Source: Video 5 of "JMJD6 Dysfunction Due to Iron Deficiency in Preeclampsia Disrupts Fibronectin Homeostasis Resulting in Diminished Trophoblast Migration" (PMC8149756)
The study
The authors grow mesenchymal stromal cells from human placentae (pMSCs) of term control or preeclamptic pregnancies, remove the cells to leave the matrix they deposited, and test how this matrix supports the movement of HTR-8/SVneo cells, a human extravillous trophoblast line.

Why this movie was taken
It is one of six scratch-wound movies, in three pairs: control or preeclamptic matrix; matrix from control pMSCs given vehicle or minoxidil (a lysyl hydroxylase inhibitor); matrix from preeclamptic pMSCs given vehicle (DMSO) or 1 µM Hinokitiol (an iron-transporting compound). This one is probably the preeclamptic, vehicle condition, but that is unsure. HTR-8/SVneo cells were grown to confluence on the matrix and scratched with a pipette tip. Single panel, greyscale transmitted light, no fluorescent marker. The methods give one image every 15 min for 18 h; this file has 62 frames. No clock or scale bar is visible.

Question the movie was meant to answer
How do the cells bordering the scratch behave over time on this matrix, and how much does the cell-free area change?

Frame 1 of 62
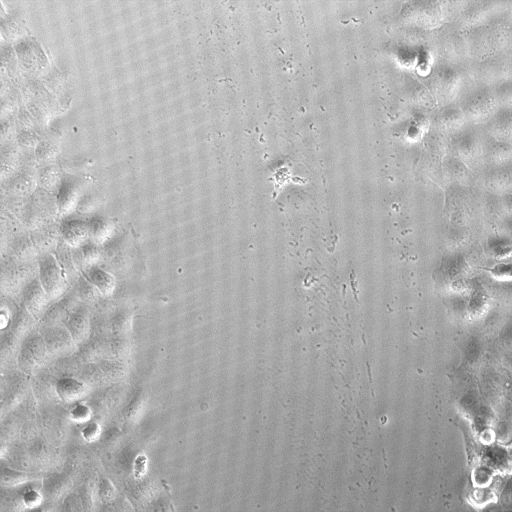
Two sheets of HTR-8/SVneo trophoblasts face each other across a fresh scratch, on matrix that placental stromal cells laid down before being removed. In the placenta, extravillous trophoblasts leave the anchoring villi, invade the decidua and remodel the spiral arteries; in preeclampsia this invasion is often shallow. Here the matrix, probably preeclamptic, is what is being tested.

In other scratch assays, cells that lose neighbours on one side polarise toward the space: Rac-driven actin assembly pushes out lamellipodia, integrins grip matrix proteins such as fibronectin and collagen, and myosin pulls the body forward. Matrix composition and stiffness can alter each step, while division can also help fill the gap.

At this moment the wound is wide open, spanning well over half the field. Both borders are uneven, and most edge cells remain flat and packed against their neighbours, with a few thin margins reaching into the gap. Several border cells are rounded and refractile, probably loosened or injured by the tip, though some could be mitotic. Inside the gap, a small ragged body may be a stranded cell or remnant, and streaks of debris run along the scratch. Transmitted light cannot show how much matrix survived there. One frame cannot reveal migration.

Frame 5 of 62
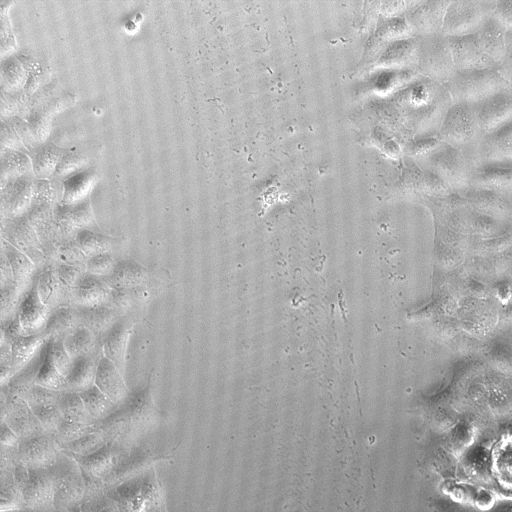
Within about an hour of wounding, both trophoblast sheets have begun to advance, well before any gap closure. Measured against debris fixed in the scratch, which corrects for field drift, border cells push thin, flat margins and pointed processes onto the cleared surface. The advance is uneven: the upper part of the opposite sheet spreads into the gap, while a smooth, concave margin below it hardly moves. Such taut arcs often contain actomyosin cables under tension, but actin is not labelled here. Neighbours remain in contact, so this is sheet spreading rather than single-cell escape.

Behind the left border, a rounding cell becomes two equal, round daughters that flatten back into the sheet within roughly half an hour. The adjacent round pair also respreads, so I overstated injury earlier: some of those cells were mitotic. Division adds cells, but the early advance looks mainly like spreading. The refractile clump at the lower opposite border persists, probably damaged cells. The central body stays put, favouring a remnant.

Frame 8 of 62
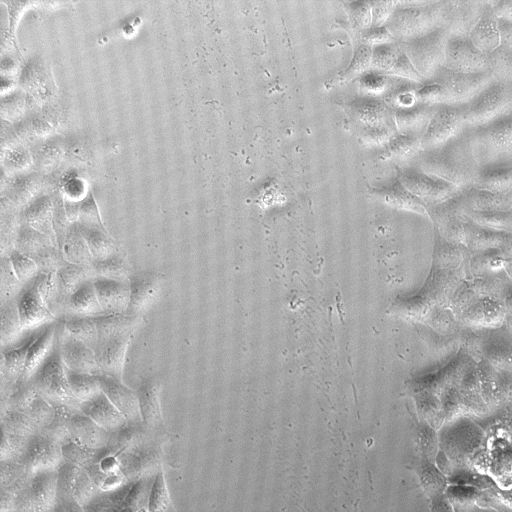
Over roughly 45 minutes, the trophoblast sheets keep spreading, but the wound remains wide. Relative to fixed debris, upper cells of the opposite sheet advance with a refractile body embedded among or lying on them, so whole cells are moving, not just lamellipodia. The sheet's concave arc stays nearly fixed at its deepest point while protruding cells advance at both ends. Traction at these ends could be stretching the arc, although locally poor matrix adhesion could also hold it back. The left border gains less ground.

Division continues: two cells in the left sheet, one near its upper end and one lower down, split into paired daughters, and an edge cell between them rounds up, probably entering mitosis. Rounding weakens matrix grip, so that edge cell may pause locally.

At the lower opposite border, rounded cells flatten into a closely joined pair, so calling the whole clump damaged was too broad; only its blebbed, refractile part still fits that reading.

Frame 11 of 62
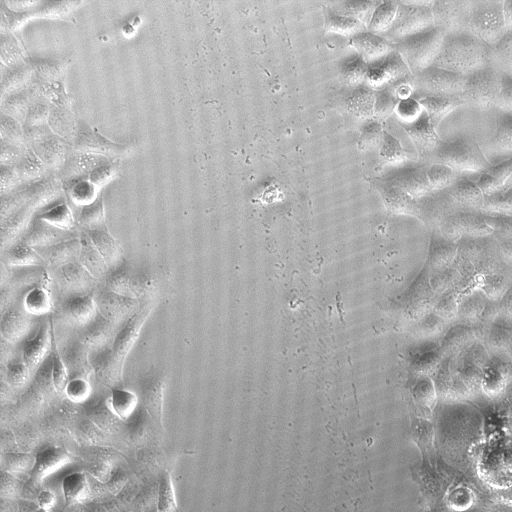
The trophoblast sheets keep advancing as a burst of cell rounding appears. On the left, upper border cells gain ground they lacked earlier, with a broad-based, pointed lamella reaching well into the gap. The edge cell that rounded before is still spherical and undivided 45 minutes later, but it has been carried slightly forward and a spread neighbour now lies ahead of it. So my suggested local pause did not hold back the sheet: adjacent cells kept pulling.

Several more cells in both sheets become round or partly retracted, mostly in the latter half of the interval, while the earlier daughter pair respreads. Mitosis is the likeliest reason, since cells disassemble many of their adhesions to divide, but these have not visibly split, so stress-induced retraction remains possible.

In the lower opposite sheet, cells fill a notch between two lobes and reach fixed debris, evening out the margin. The concave arc above has shallowed only slightly, and the wound remains wide.

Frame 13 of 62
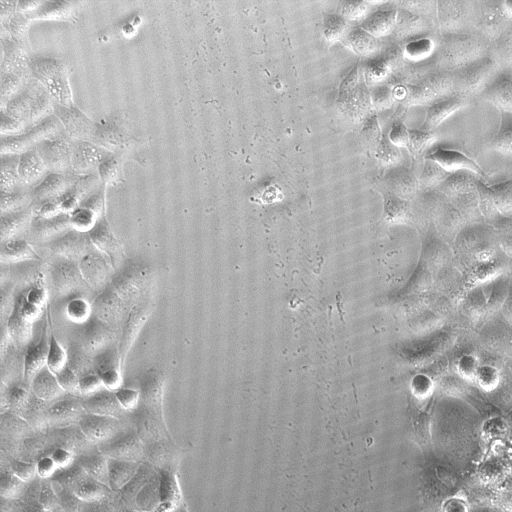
The burst of rounding was mostly mitosis, making stress-induced retraction less likely for many of these cells. In the left sheet, the round cell midway down becomes two daughters. A lower one pinches into a dumbbell, which suggests cytokinesis, and the opposite sheet gains a new round pair. A retracted cell just behind the left border rounds fully, then leaves two smaller bodies within 30 minutes. Its long-rounded neighbour has still not divided after about 90 minutes, so mitosis may be delayed there, though damage is possible.

More cells round up, including one at the lower opposite border with thin strands below it, probably retraction fibres still gripping the matrix.

Meanwhile the wound narrows little. The lowest left border and upper-left lamella creep forward, but the point above the opposite concave arc withdraws slightly as the arc's deepest part advances. The arc is therefore flattening from both ends, as line tension would predict, although a local loss of adhesion could also explain the withdrawal.

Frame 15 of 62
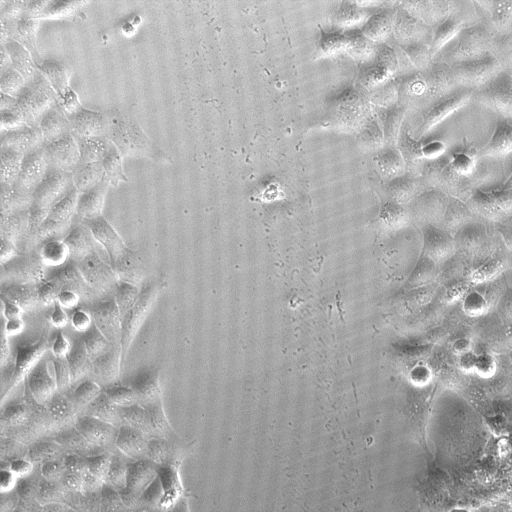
The trophoblasts are now completing divisions while the sheets gain ground only locally. Three rounded cells behind the left border each become a pair within the last 15 minutes, and the teardrop daughters of one keep thin tails that probably mark residual attachments. In the upper opposite sheet, an elongated cell contracts to a sphere and then splits, all within 30 minutes. The small round bodies behind the lower left border flatten within one interval, as re-adhering daughters would.

One sphere, probably the long-rounded cell noted earlier, still has not divided and shifts deeper into the left sheet. It may be weakly attached and pushed along by neighbours, with mitotic delay or damage still possible.

The upper-left lamella lengthens, and the opposite upper cells extend a thin, pointed margin, while much of the remaining border hardly moves. The concave arc also stalls, so I read too much into its brief flattening: tension may persist, but adhesion could be balancing it.

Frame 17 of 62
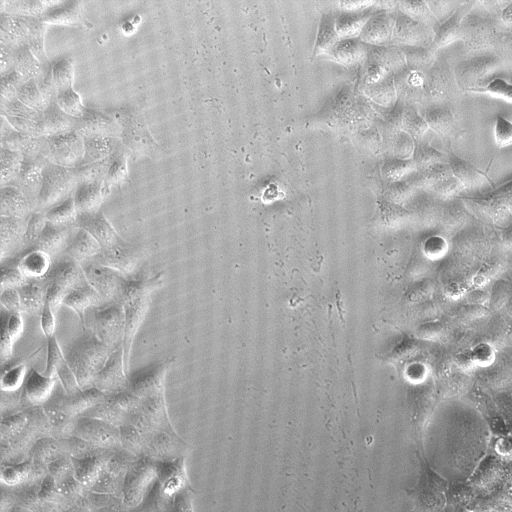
The trophoblast sheets are mostly reorganising internally, with little net closure. Daughters of the recent divisions in the left sheet re-adhere within 15 to 30 minutes. Two become slender spindles joined end to end, either by a lingering cytokinetic bridge or by ordinary cell contact. Neighbours below them contract and round up, opening a cell-free pocket behind the border. Mitosis is again likely for those contracting cells, but they have not split.

In the opposite sheet, a cell bordering the concave arc retracts and becomes a sphere, probably entering mitosis. The arc neither springs open nor collapses, so that cell alone was not holding it. Near that sheet's lower border, a second pocket, which opened beside the refractile clump about two and a half hours ago, becomes a smooth-rimmed oval, consistent with tension around its edge.

At the wound, the upper-left lamella withdraws its pointed tip, so some of that earlier gain was reversible protrusion. The lower-left corners creep forward slightly. The long-undivided sphere drifts farther back, which fits weak attachment.

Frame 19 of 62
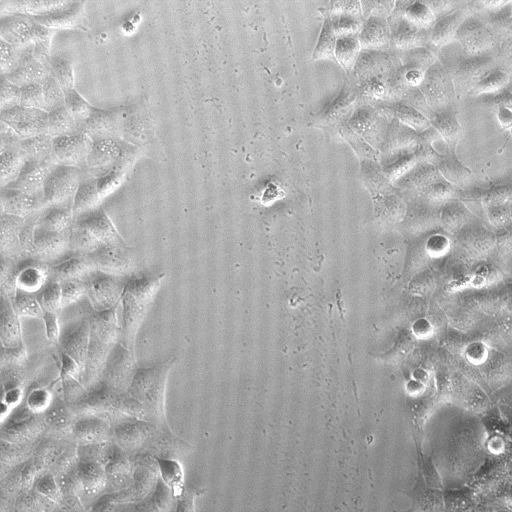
The trophoblasts are still turning over their attachments through division, while the wound narrows only locally. In the left sheet, one of the two contracting cells beside the pocket rounds and then becomes a pair, confirming mitosis there; the other stays round. The end-to-end spindles shorten and part during the second half of the interval, so their link was temporary, whether bridge or contact. A rounded neighbour re-spreads, but the pocket remains partly open.

In the lower opposite sheet, a sphere elongates and then splits within 30 minutes, while a cell above it rounds, probably entering mitosis. The sphere beside the concave arc stays undivided.

At the wound, cells along the arc's upper shoulder move forward, while its deepest part barely shifts. On the left, the cell below the upper lamella broadens forward, leaving a smooth arc beneath it, which suggests spreading between anchored points under tension. A cell with refractile material at the lower left border contracts, from either injury or rounding for division. The long-undivided sphere drifts farther along the sheet, making ordinary mitosis less likely.

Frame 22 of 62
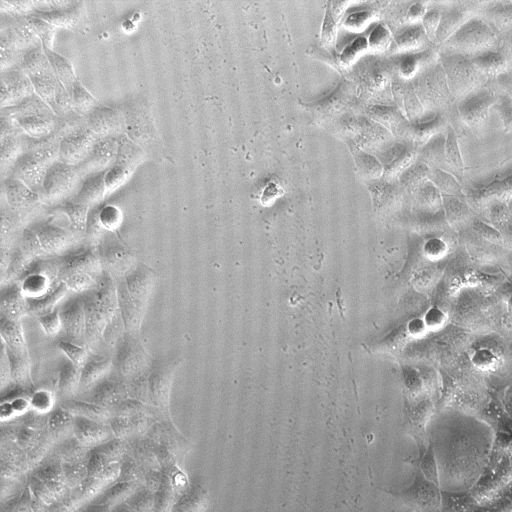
The trophoblasts keep cycling through mitotic rounding while the wound edge gains only local ground. In the opposite sheet, a cell contracts against the sphere near the lower border and rounds fully within the last 30 minutes, so two round cells now sit side by side. The sphere itself has been round for about an hour without splitting, while the pair below it flattens back into the sheet. At that sheet's upper edge, a spread cell becomes spherical within one interval; a tight cluster of rounded cells follows, probably including its daughters. One lower sphere turns irregular and blebbed, from either division or death.

On the left, a tapered edge cell abruptly rounds in the final interval, leaving a thin thread that is probably a retraction fibre. The contracted lower-left cell respreads beside persistent refractile material, with no clear division, so transient retraction fits better.

Flat lamellae extend from the upper opposite margin and beside the oval pocket, whereas the left pointed tip retreats as the notch below partly fills. The pockets persist. The arc-side and drifting spheres remain undivided, so mitotic delay or damage stays possible.

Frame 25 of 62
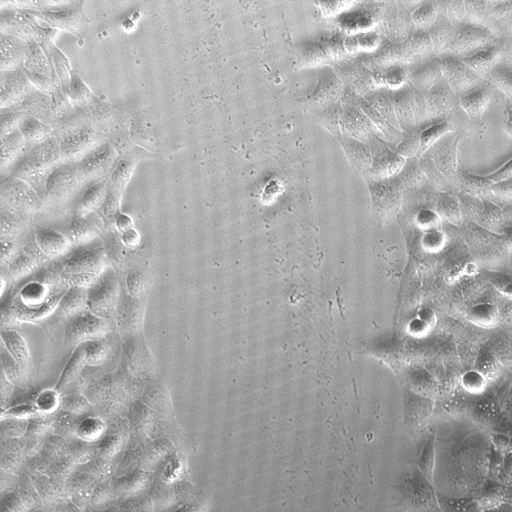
The trophoblasts are completing delayed divisions while the wound margin advances and retreats locally. The sphere beside the opposite sheet's concave arc finally splits within the first 15 minutes, roughly 90 minutes after rounding. Damage is therefore unlikely there; a slow mitosis fits better. Farther down that sheet, the recently rounded neighbour of another sphere splits in the same interval, and its small daughters press against that sphere, which stays undivided. The rounded left edge cell divides a little later, and its still-round daughters sit slightly forward of where it was. The arc above them is now sharply curved, probably stretched between attached cells. The drifting sphere remains undivided.

At the upper opposite border, the rounded cluster partly flattens as a broad lamella fills the notch beside it, a real gain by spreading. Elsewhere, the lower-left border loses a protrusion and straightens, and the thin margin beside the oval pocket partly withdraws, so contact with matrix is not always kept.

In the left sheet, the triangular cell beside the pocket briefly rounds up on a long process, then flattens without visible division. The pocket changes shape but stays open.

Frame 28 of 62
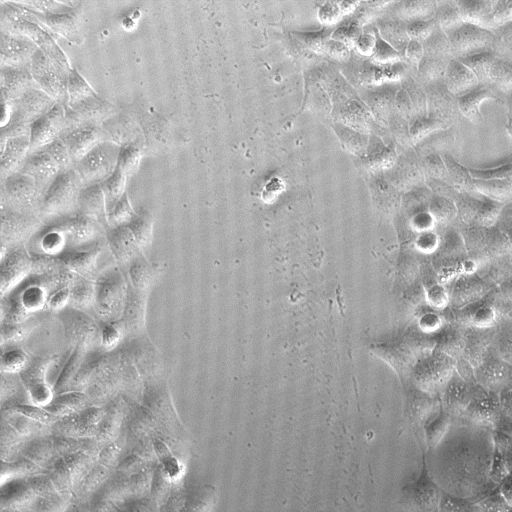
Newly divided trophoblasts are regripping the matrix and restoring the left border. The edge daughters flatten within the first 15 minutes, and by the end a thin margin extends past their former position. The sharp arc above them partly fills, so that indentation largely reflected temporary rounding rather than a stable barrier. Higher up, the left lamella broadens.

Division can be quick: a sphere deep in the lower left sheet splits and flattens within 30 minutes, and one in the upper opposite sheet also becomes a spreading pair. By contrast, two adjoining spheres beside the concave arc stay round throughout, so re-adhesion timing varies. The arc still shallows slightly as a thin margin advances.

Other cells loosen. One in the left sheet becomes spherical, probably entering mitosis, and another beside its pocket contracts without dividing. That pocket shrinks as neighbours spread. The opposite oval pocket persists, its wound-side wall drawn into a thin strand, probably under tension. The main wound remains wide.

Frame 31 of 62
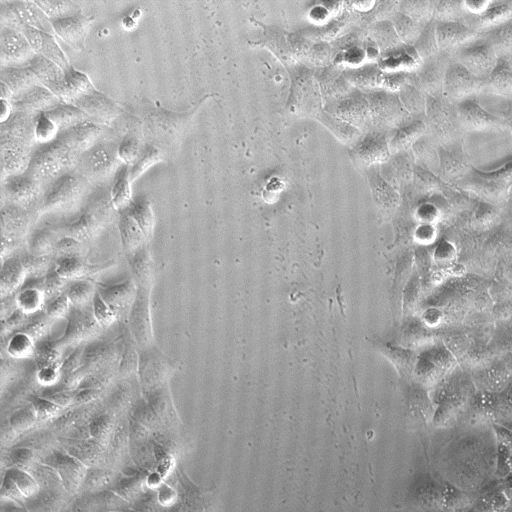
The trophoblast sheets are now closing the upper wound by spreading from both sides. The left lamella has reached much farther into the gap, and its concave rim sweeps to a pointed tip, suggesting traction between anchored sites. The opposite upper margin also spreads thinly and extends a process, while the middle and lower borders gain little. Since the left tip has retreated before, this reach may not hold until cell bodies follow.

Division continues. The recently rounded cell in the left sheet becomes two small daughters within 15 minutes, then flattens, confirming mitosis. At the lower-left border, a cell rounds and becomes two adjoining bodies, probably daughters, beside persistent refractile material. Two upper opposite neighbours round, then elongate or partition, probably dividing.

The arc-side pair remains round, and a neighbour rounds beside it, so re-adhesion lags there. Spreading cells nearly close the deep left pocket, while a new one opens closer to the border. Below the closing pocket, the cell that rounded there more than three hours ago and never divided has become a small sphere with ragged material beside it; slow division or damage is possible.

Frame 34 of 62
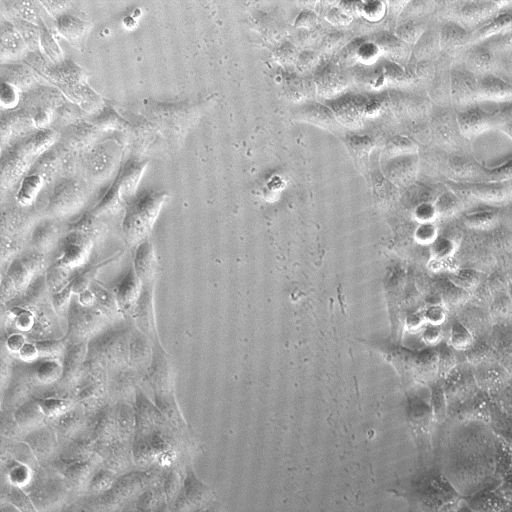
The trophoblasts consolidate the upper narrowing while much of the wound margin barely advances. The left lamella keeps about the same reach and its concave rim fills in, so this gain has held better than earlier ones. A border cell at its base rounds, probably divides, and flattens within 30 minutes. Opposite, cells spread into the notch and reach fixed debris.

Behind the left border, a flat cell becomes a sphere within 15 minutes, splits by the next image, then starts to respread among long, thin processes beside the new pocket. The lower-left border pair also flattens within 15 minutes. Deeper in, the long-drifting sphere bursts into refractile blebs about six and a half hours after rounding, suggesting death rather than delayed mitosis, though blebbing can reverse. The sphere beside it divides instead, and the small ragged one below flattens.

In the opposite sheet, cells beside the lower long-rounded sphere round and give way to a cluster of smaller bodies, probably daughters, while that sphere itself persists. The arc-side pair stays round after more than two hours, so it may be stressed or lying on the sheet, cut off from matrix.

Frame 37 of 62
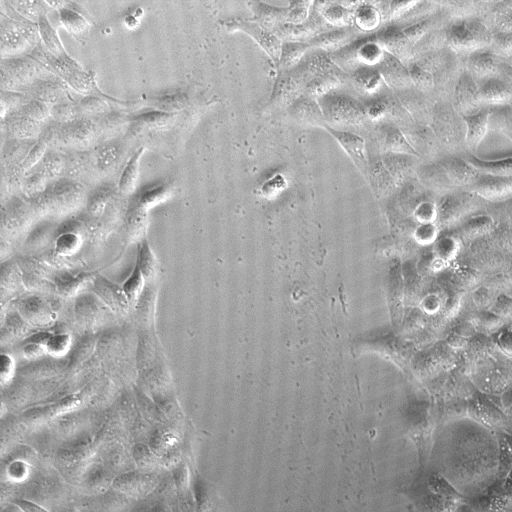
The trophoblasts now close the upper wound mainly from the opposite side. That sheet's upper cells push a lamella into the gap within about 45 minutes, and its outermost part curves between a long leading process and a second protrusion, suggesting traction between anchored sites. The left lamella holds its reach, and elongated cell bodies now lie within it, so its base is better established. The remaining distance between the sheets there has shrunk markedly.

Elsewhere the border mostly reshapes. The lower opposite spike broadens, but the margin beneath it bows inward as if stretched. A left edge cell compacts beside a small notch, and the newer pocket behind it stays open with a taut, cup-like rim, although the deeper, older pocket has closed.

In the lower opposite cluster, small spheres flatten one after another, as re-adhering daughters would. The one left was there before them and has been round for nearly five hours. In the left sheet, the drifting sphere's blebbed remains give way to flat cells, so recovery cannot be told from clearance; two neighbouring daughters stay lobed. Another left-sheet cell rounds fully, probably entering mitosis. The arc-side pair stays round.

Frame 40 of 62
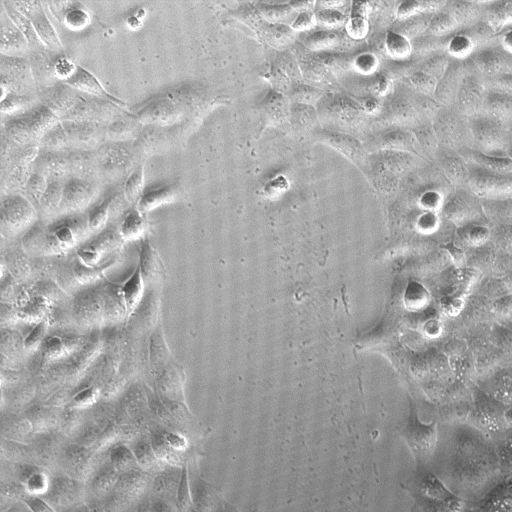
The upper trophoblast fronts keep converging but have not met. On the opposite side, cells fill most of the curved notch between the two leading processes and a lower lamella spreads, while the left lamella inches forward with a thicker cell body inside it. This suggests spreading between anchored sites is being followed by movement of cell bodies. Farther down, the left border gains modestly. The concave arc mostly holds its line, but a thin tongue begins to push out from its middle.

Division continues. The left-sheet sphere becomes irregular within 15 minutes, then leaves two daughters that part and begin to flatten, confirming mitosis. Two lobed bodies deeper in that sheet also flatten. The left pocket stays open, whereas a gap deep in the upper opposite sheet closes as neighbours spread.

Beside the lower end of the arc, a border cell rounds up in the latter half, probably entering mitosis, without the margin collapsing. The older arc-side pair stays round. In the left sheet, two cells turn blebbed in the final image, from either division or injury; one lies where the drifting sphere burst, so that cell may never have recovered.

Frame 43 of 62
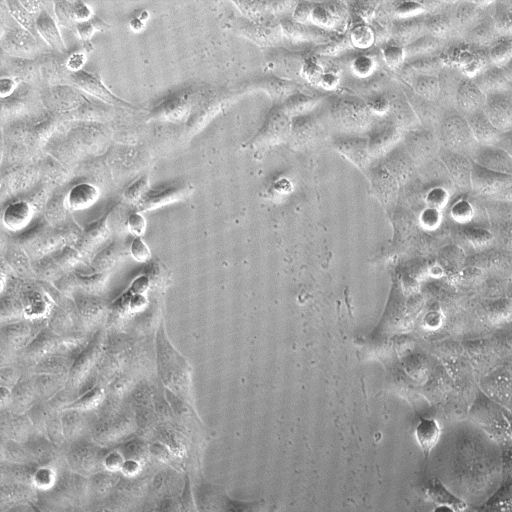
The two trophoblast sheets have now met across the upper wound, splitting the cell-free area into a small upper part and the large remaining gap. The left lamella stretches until its tip reaches the opposite sheet in the last 15 minutes; its smooth, arched lower rim suggests tension along the new bridge. Junctions cannot be seen, so this may be only first contact. Just behind it, an opposite cell rounds and becomes two irregular bodies, probably daughters, without breaking the bridge.

Lower borders gain little while cells divide. A left edge cell rounds, then splits into daughters lined up along the margin. The rounded cell below the concave arc also gives way to smaller, flattening bodies, supporting mitosis. Beside the oval pocket, the cell in its wound-side wall contracts to a teardrop held by thin fibres, weakening that wall.

The cell at the left pocket's rim becomes lobed, dividing or blebbing. One blebbed cell deeper in stays shrunken and refractile, favouring injury. The arc-side pair remains round.

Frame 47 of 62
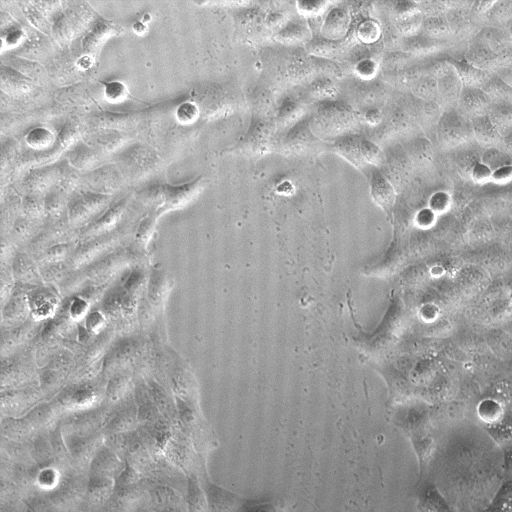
The upper bridge has become a broad sheet, so the first contact held. Cells from both sides fill the space beneath its arch until the lower rim is nearly straight; spreading between anchored ends, perhaps helped by contraction along the rim, could do this. In the last 15 to 30 minutes, two cells along the bridge's upper margin become spheres, probably entering mitosis, without parting the sheets.

Daughter cells regrip the matrix as the left border fills. Its edge daughters elongate within 15 minutes, then flatten, and the pocket behind them closes. Two nearby spheres split within 15 minutes and respread within the hour.

Opposite, the teardrop cell divides and its daughters rebuild the oval pocket's wall, so the weakening I noted was temporary. The tongue from the middle of the concave arc persists and divides it into upper and lower bays, which argues against uniformly poor adhesion there. A neighbour of the arc-side pair divides and flattens while the pair stays round. So does the sphere farther down, now round for over seven hours, so failure to spread is not confined to that pair. The lower wound remains wide.

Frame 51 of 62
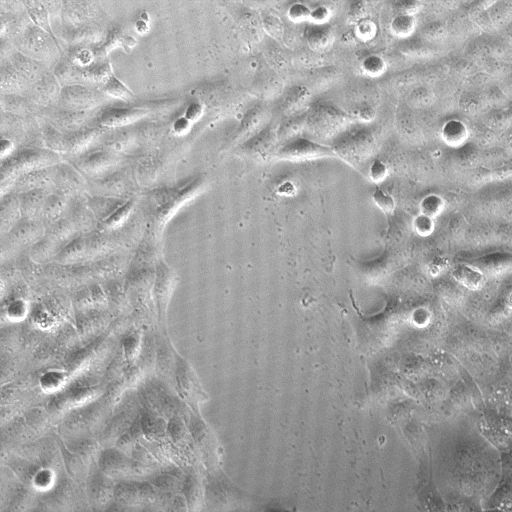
The bridge between the two trophoblast sheets holds while its cells divide, so rounding does not release the tissue. Its left sphere becomes lobed within 15 minutes and elongates back along the upper gap, confirming mitosis; the other splits by 30 minutes, but its daughters stay round. In other cells, mitosis weakens grip on the matrix but strengthens adhesion to neighbours [PMC10104879], which could help the bridge hold. The lower rim barely advances, although an elongated cell body now lies along it.

Elsewhere, border cells regain contact with matrix. A notch on the left fills into a smooth, concave margin, and the lower opposite sheet spreads into its indentation. In the lower bay of the concave arc, a rim cell rounds, divides and flattens within the hour, and the bay ends smaller. A sphere beside the larger oval pocket divides and flattens just as quickly. In contrast, a cell on the arc's upper shoulder rounds and splits into two compact bodies strung along the margin, probably daughters yet to respread.

Several left-sheet daughters flatten within 15 to 30 minutes, whereas the arc-side pair remains round. Re-adhesion therefore still varies between cells, and the large gap remains open.

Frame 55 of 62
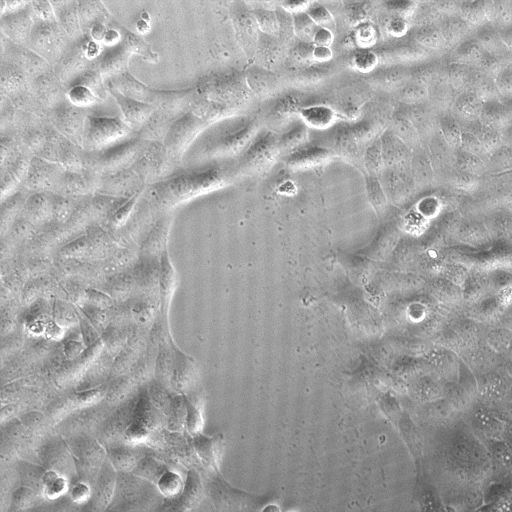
The trophoblasts seal the lower bay of the concave arc, while one cell of the long-rounded arc-side pair breaks down. Neighbours spread across the bay within 30 minutes, gathering its debris strand into a tangle as if pulling on it, and the opposite margin there gains ground. The larger oval pocket below stays outlined. The lower arc-side sphere abruptly becomes a cluster of refractile blebs 15 to 30 minutes into the interval, resembling apoptosis; its partner stays round. Failed re-adhesion may have preceded this (anoikis is a guess), but prior damage could explain both.

Healthy daughters behave differently. The two compact bodies on the arc's shoulder flatten within 15 minutes, confirming my reading and restoring the margin. The elongated cell on the bridge's lower rim rounds, splits and flattens within 45 minutes without parting the sheets, although a larger cell above it contracts and stays rounded. The bridge's still-round daughters also respread, and its rim moves slightly toward the fixed central remnant. At the lower-left border, an edge cell rounds, divides and begins respreading, with little net advance. The upper gap shrinks, but the lower wound stays wide.

